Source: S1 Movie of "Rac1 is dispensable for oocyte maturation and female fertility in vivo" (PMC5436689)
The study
The authors delete the Rac1 gene specifically in growing mouse oocytes (loxP-flanked Rac1 with Zp3-Cre) and compare oocyte maturation and female fertility with those of littermates that carry the loxP-flanked alleles but no Cre.

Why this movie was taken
It is the control recording, an oocyte from a Rac1 loxP/loxP female without Cre, maturing in vitro in M16 medium. Oocytes were collected at the germinal vesicle stage and microinjected with Alexa 488-phalloidin, which labels actin filaments (green). Chromosomes are stained with Hoechst 33342, recoloured from blue to red. Live confocal imaging, single panel, began after 1-2 h of culture. The printed clock (h:min:s) runs from 0 to about 14 h over 43 frames, so roughly 20 min apart if evenly spaced. Scale bar 20 µm.

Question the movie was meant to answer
How do the chromosomes and actin change in position, shape and brightness while a control oocyte matures, and when?

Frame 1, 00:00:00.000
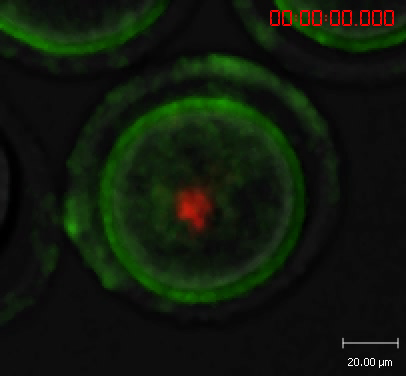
This fully grown mouse oocyte is at the start of meiosis I, with its chromosomes condensed but still deep in the cytoplasm. They form one compact, irregular clump about 12-16 µm across, only about 4-5 µm from the centre of a cell roughly 73 µm wide. No rounded nucleus is apparent, so the germinal vesicle has probably just broken down and the bivalents are gathering in early prometaphase. Without a spindle or nuclear envelope marker, a late germinal vesicle with collapsed chromatin remains possible.

Phalloidin shows a continuous actin cortex, about half as bright on the flank farthest from the chromosomes as elsewhere. No thickened cap lies beside the chromosomes, so this unevenness probably reflects labelling or depth rather than chromatin-induced polarity. The fainter mottled signal inside may include the cytoplasmic actin mesh. The patchy outer shell lies at the zona pellucida, possibly follicle-cell remnants or nonspecific label, and is not oocyte cortex.

In mouse oocytes generally, microtubules build the spindle near the centre, and cytoplasmic actin then moves it to the cortex. Chromatin there, through Ran-GTP, induces an actin cap, and a very unequal division expels a small polar body, conserving cytoplasm for the embryo. Active Rac accumulates at this cortex over the chromatin [PMC3690527]. With Rac1 intact, this control sets the normal timing of chromosome migration and actin remodelling against which the knockout is judged.

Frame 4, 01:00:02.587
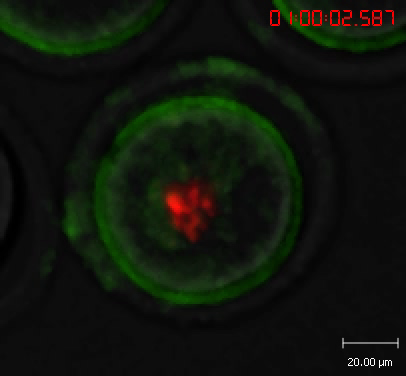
The oocyte is moving through prometaphase I: its chromosomes are separating from one another while the group stays near the cell centre. The compact clump has loosened into several distinct Hoechst-stained bodies with gaps between them, and now spans about 19 by 23 µm. An intense body appeared on one side by 20 min, and the clearest separation came in the last 20 min. This favours the earlier reading that the germinal vesicle had already broken down.

Microtubules assembling around the chromosomes are probably pushing the bivalents apart, as in other mouse oocytes, but the spindle is unlabelled. The intense body could be overlapping bivalents or clustered AT-rich centromeric heterochromatin, which Hoechst favours; dye uptake or focus may add to the brightening.

The group remains about 4 µm off centre, so migration has not begun. Cortical actin shows no cap. It dims slightly, but so do the neighbouring oocytes and the zona signal, which suggests bleaching rather than filament loss.

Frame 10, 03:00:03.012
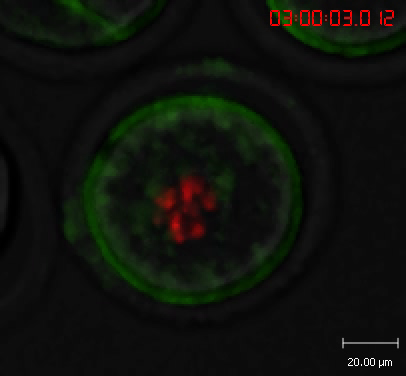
The oocyte remains in prometaphase I: its bivalents keep spreading and changing places, and have not yet aligned on a plate. The intense body broke up by 1 h 20 min, which fits overlapping bivalents moving apart better than steady dye uptake. By 3 h about six or seven bodies, some probably holding several of the 20 bivalents, lie loosely around a fainter middle, spanning about 22 by 24 µm. In other mouse oocytes bivalents form a belt around the assembling spindle before congressing; this could be such a belt, but one plane without a spindle label cannot show it.

The group stays about 4 µm off centre, so directed migration is still not evident. No actin cap has formed, but one side of the oocyte has gradually bulged some 4 µm toward the zona, beside a weak point in the actin cortex. Local cortical softening is possible, though a focal shift could contribute. Cortical and zona signals both dim further, again suggesting bleaching.

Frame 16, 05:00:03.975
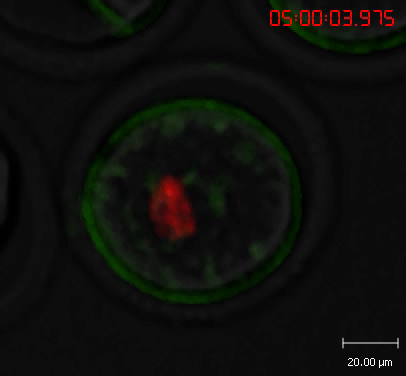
The oocyte brings its bivalents into a metaphase-plate-like arrangement, so it is probably moving from late prometaphase toward metaphase I. Until about 3 h 40 min the bivalents still shift within a loose group. Over the next hour they draw together into a dense bar, about 8 by 22 µm at 4 h 40 min, with a fainter fringe on one side that may be late-congressing bivalents or part of the plate lying out of focus. Congression probably reflects kinetochore and motor forces on a bipolar spindle, which remains unlabelled.

By 5 h the bar has become a dimmer, mottled oval about 17 by 23 µm. Such a rapid change most simply fits a plate turning from edge-on to oblique as the spindle rotates, although loosened alignment is possible.

The group's centre is now about 7 to 8 µm off the cell centre, but its leading edge has advanced only about 2 µm, so compaction explains much of this and migration is at most beginning. No thick actin cap has formed. However, the cortex nearest the chromosomes holds almost all its phalloidin signal between 3 and 5 h while most of the rest loses about a quarter, so cortical polarity may just be starting.

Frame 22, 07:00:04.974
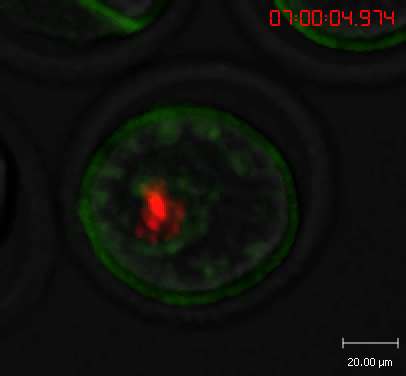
The oocyte is probably in metaphase I, with its chromosomes drifting slowly toward the nearest cortex but no sign yet of anaphase. At 5 h 20 min they return to a sharp bar about 8 by 22 µm, which supports the earlier view that the 5 h oval was a tilted plate. From 5 h 40 min the bar fans out at one end, and by 7 h small Hoechst-stained bodies surround a bright core. A spindle tilting again could reveal these bivalents, though some may be losing alignment; no two separating sets appear.

The group now lies about 11 µm off centre, its leading edge roughly 18-20 µm from the cortex rather than 23-24, although the fanning accounts for part of this.

A phalloidin-positive arc becomes clearer on the cell-centre side, separated from the chromosomes by a dark zone; mean signal there about triples between 5 and 7 h. It probably marks cytoplasmic actin around the unlabelled spindle, which in mouse oocytes helps drive migration [PMC6959240].

The cortex facing the chromosomes keeps its phalloidin signal while the rest stays dimmer, and is now about 1.5 times the cortical median. This modest polarity could be an early response to the approaching chromatin, although the bulged shape of that side could also brighten it. No thick cap has formed.

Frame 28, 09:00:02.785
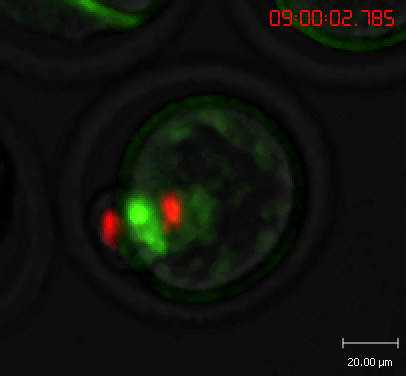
The oocyte goes through anaphase I and begins pinching off its first polar body, giving one set of homologues to each side. Between 7 h 40 min and 8 h 20 min the chromosomes move outward faster than before, by about 3-4 µm. By 8 h 40 min they form two sets about 10 µm apart, with the outer set's leading edge still about 11 µm from the cortex. By 9 h both have compacted and lie about 23 µm apart, consistent with elongation of the unlabelled spindle.

Cytoplasmic phalloidin around the cell-centre side of the chromosomes rises further to 8 h 40 min, then jumps by about half at 9 h into a cloud behind the oocyte's set, while distant cytoplasm stays dark. In other mouse oocytes a similar formin-dependent actin rise at anaphase onset pushes the spindle outward [PMC6168559].

The polar body's outer edge lies near the former cell edge, while the adjacent oocyte surface draws inward by about 11 µm and the opposite surface shifts outward by 4-5 µm. The furrow has thus apparently cut around the outer set more than the cortex protruded.

Before anaphase the facing cortex is about 1.5-1.7 times as bright as the cortical median, but no thick cap appears. By 9 h an intense phalloidin band about 23 µm long lies between the sets, probably a contractile ring seen obliquely or actin concentrated at the furrow. The remaining cortex dims while the neighbours change less, so actin or bound phalloidin may have been redistributed. Complete abscission is not yet shown.

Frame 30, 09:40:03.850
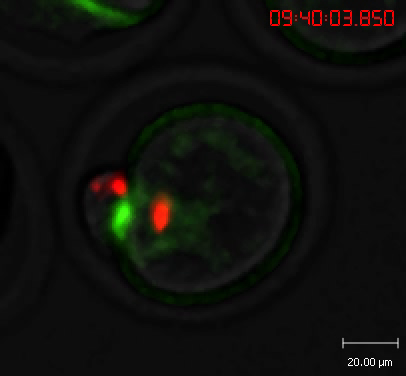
The oocyte is in late cytokinesis of meiosis I, and its furrow is narrowing around the polar body's base. The phalloidin band first becomes compact and evenly bright at 9 h 20 min, then shrinks from about 23 to 14 µm and dims by 9 h 40 min, now at the neck between the cells. This supports a constricting contractile ring, with myosin II probably pulling on the actin, followed by partial disassembly. A small focal change could add to the dimming, since a neighbour's cortex fades too. Abscission cannot be judged without a membrane or midbody marker.

The two chromosome sets now behave differently. The oocyte's set stays a dense bar, about 7 by 14 µm, probably already heading for metaphase II, as mouse oocytes skip interphase between the divisions. The polar body's set dims, then appears as two unequal bodies about 15 µm to one side, so the polar body has probably turned or its chromosomes have dispersed. The oocyte still shows no strong actin cap over its own chromosomes.

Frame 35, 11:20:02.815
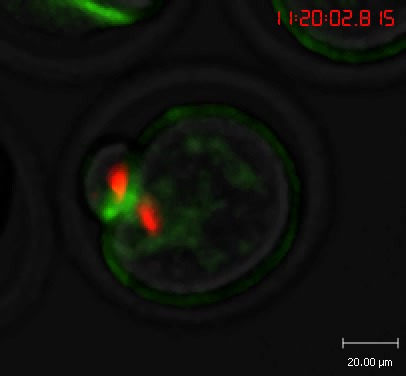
The oocyte has probably moved directly into meiosis II, re-forming a metaphase II-like plate beside the first polar body. Its chromosome bar dims into a diffuse, roughly triangular patch at 10 h 20 min, then recompacts by 10 h 40 min into an oblique bar that persists and lies about 4 µm nearer the polar body. This fits spindle reassembly and realignment of sister-chromatid pairs, although plate tilt or focus could produce a similar change and no spindle is labelled.

The polar body shifts along the oocyte surface, while the neighbouring oocyte margin rounds outward by about 5 µm. Its chromosomes become one bright compact body, so their earlier scattering was transient or out of plane.

The phalloidin band turns with the polar body and is bright again at 10 h to 10 h 20 min, so the 9 h 40 min dimming was not steady disassembly. It then weakens into two lobes, probably ring remnant, although part may be cortical actin induced by the nearby chromatin. Abscission remains unproven.

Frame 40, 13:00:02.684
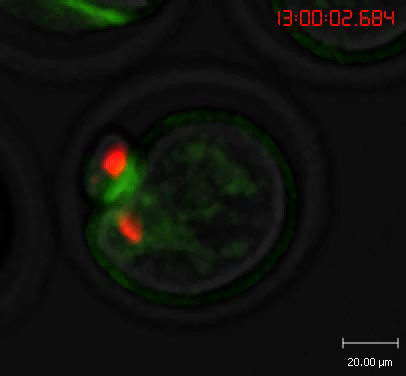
The oocyte appears to be holding a metaphase II-like state while its chromosomes and the polar body's move apart. Its plate briefly dims and broadens at 12 h, then returns to a bar about 7 by 12 µm, and no sister chromatids separate. This is what metaphase II arrest would look like; in other mouse oocytes Emi2 maintains it until fertilisation.

The plate shifts gradually by about 8 µm into a margin that bulges outward by 5-6 µm beside the polar body, so it gains little on the cortex facing it. Local reshaping of the oocyte probably carries much of this movement, with cytoplasmic actin flow a possible contributor. Phalloidin on this bulging margin is about 1.5-1.9 times as bright as on the remaining cortex, a modest enrichment that may be an early response to the nearby chromatin rather than a thick cap.

The polar body slides the other way, widening the gap between the two sets from about 17 to 25 µm. A minute Hoechst-stained speck stays apart from its main chromatin mass, possibly a stray chromosome or fragment.

The phalloidin lobes merge into one oblique band that stays with the polar body. This weakens the idea of a simply dissolving ring remnant and suggests retained actin at the polar body-oocyte interface.

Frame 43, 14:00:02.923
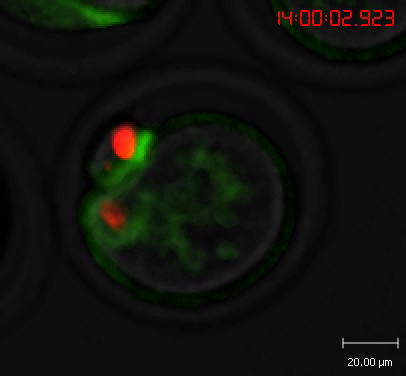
The oocyte still holds its metaphase II-like state while its plate moves steadily closer to the cortex. The plate shifts about 8 µm over the hour. The facing margin bulges only about 2 µm further, so this time the chromosomes gain roughly 4 µm on it, leaving about 12 µm. A phalloidin arc becomes clearer on the plate's cell-centre side, around a dark zone probably occupied by the spindle. Cytoplasmic actin flow may be pushing the spindle outward, as in other metaphase II mouse oocytes.

Phalloidin on the margin nearest the plate rises by about half and reaches roughly three times the remaining cortex, up from under twice at 13 h. This is probably an early actin cap forming over the approaching chromatin, although it stays far dimmer than the polar body's band. The plate's dimming could be tilt or defocus; no sister chromatids separate.

The polar body flattens along the oocyte and keeps sliding, with the small Hoechst-stained speck still apart from its main chromatin. Its actin band concentrates beside its own chromatin and dims farther away, apparently on the polar body side of the boundary. This favours chromatin-induced cortical actin over the retained interface actin suggested earlier, although ring remnant remains possible. Abscission is still unproven.

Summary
A mouse oocyte divides very unequally by placing its spindle off centre and letting cortical actin pinch off a small polar body. Here the oocyte starts with clumped chromosomes near its centre, probably just after germinal vesicle breakdown. Its bivalents separate by 1 h, keep rearranging through 3 h and form a plate-like bar by about 4 h 40 min. They drift toward one side, faster in the 40 min to 8 h 20 min, while actin builds up around them in the cytoplasm and the facing cortex becomes modestly enriched. Anaphase I is visible by 8 h 40 min, with the chromosomes still well inside the cell. By 9 h the two sets lie about 23 µm apart and an intense phalloidin band lies between them, probably actin of the contractile ring. The furrow narrows by 9 h 40 min. The oocyte's set re-forms a metaphase II-like bar by 10 h 40 min and remains undivided to 14 h, while the plate moves closer to the cortex. The unlabelled spindle, and the roles of microtubules, myosin II and Ran-GTP, are inferred from other work. Completed abscission is not shown.

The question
The movie answers it partly. The chromosomes change from a central clump (0 h) to scattered bodies (1-3 h), a bar (4 h 40 min), two sets (8 h 40 min to 9 h), and a metaphase II-like plate beside the polar body (10 h 40 min to 14 h). Actin begins as a continuous but somewhat uneven cortex, which fades along with the neighbours and zona, probably by bleaching. The cortex facing the chromosomes fades least, reaching about 1.5 times the cortical median by 6-7 h and up to 1.7 by 8 h 20 min. Cytoplasmic actin near the chromosomes rises several-fold from 5 to 9 h. Actin then concentrates between the sets at 9 h and later on the polar body's inner side. Cortex near the oocyte's plate reaches about three times the remaining cortex by 14 h, probably an early cap. Timing is resolved to about 20 min. One plane, bleaching and one oocyte prevent reliable actin quantification, and Rac1's role cannot be judged from the control alone.

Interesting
1. Anaphase begins with the outer set's leading edge about 11 µm from the cortex, with no thick actin cap, and the furrow cuts inward around the outer set. Cytoplasmic actin rises around the chromosomes beforehand and peaks at 9 h. In other mouse oocytes such a rise drives spindle migration after anaphase onset [PMC6168559], so late actin pushing, with spindle elongation, may complete the asymmetry. I am moderately sure, because a cap could lie out of plane and the oocyte's set does not clearly move outward; 3D imaging with spindle and membrane markers at 2-min intervals, with and without formin inhibition, would test this.

2. By 3 h the oocyte bulges beside a weak point in its actin cortex, on the side where the polar body later forms, before clear chromosome migration. Early cortical softening might mark the future division site, but coincidence or focus is possible. Confidence is low; tension mapping across many oocytes, or local laser ablation of the cortex, would test it.

3. The polar body's actin band persists for about 5 h, moves with it and finally concentrates beside its chromatin. Chromatin may sustain this actin, or it may be ring remnant. The paper's Rac1-deleted oocyte also keeps such a band beside its polar body chromatin, so Rac1 may not be essential for it. Confidence is moderate for persistence, low for cause; photobleaching labelled actin, tracking a midbody marker and inhibiting Ran or Arp2/3 after furrowing could separate these.

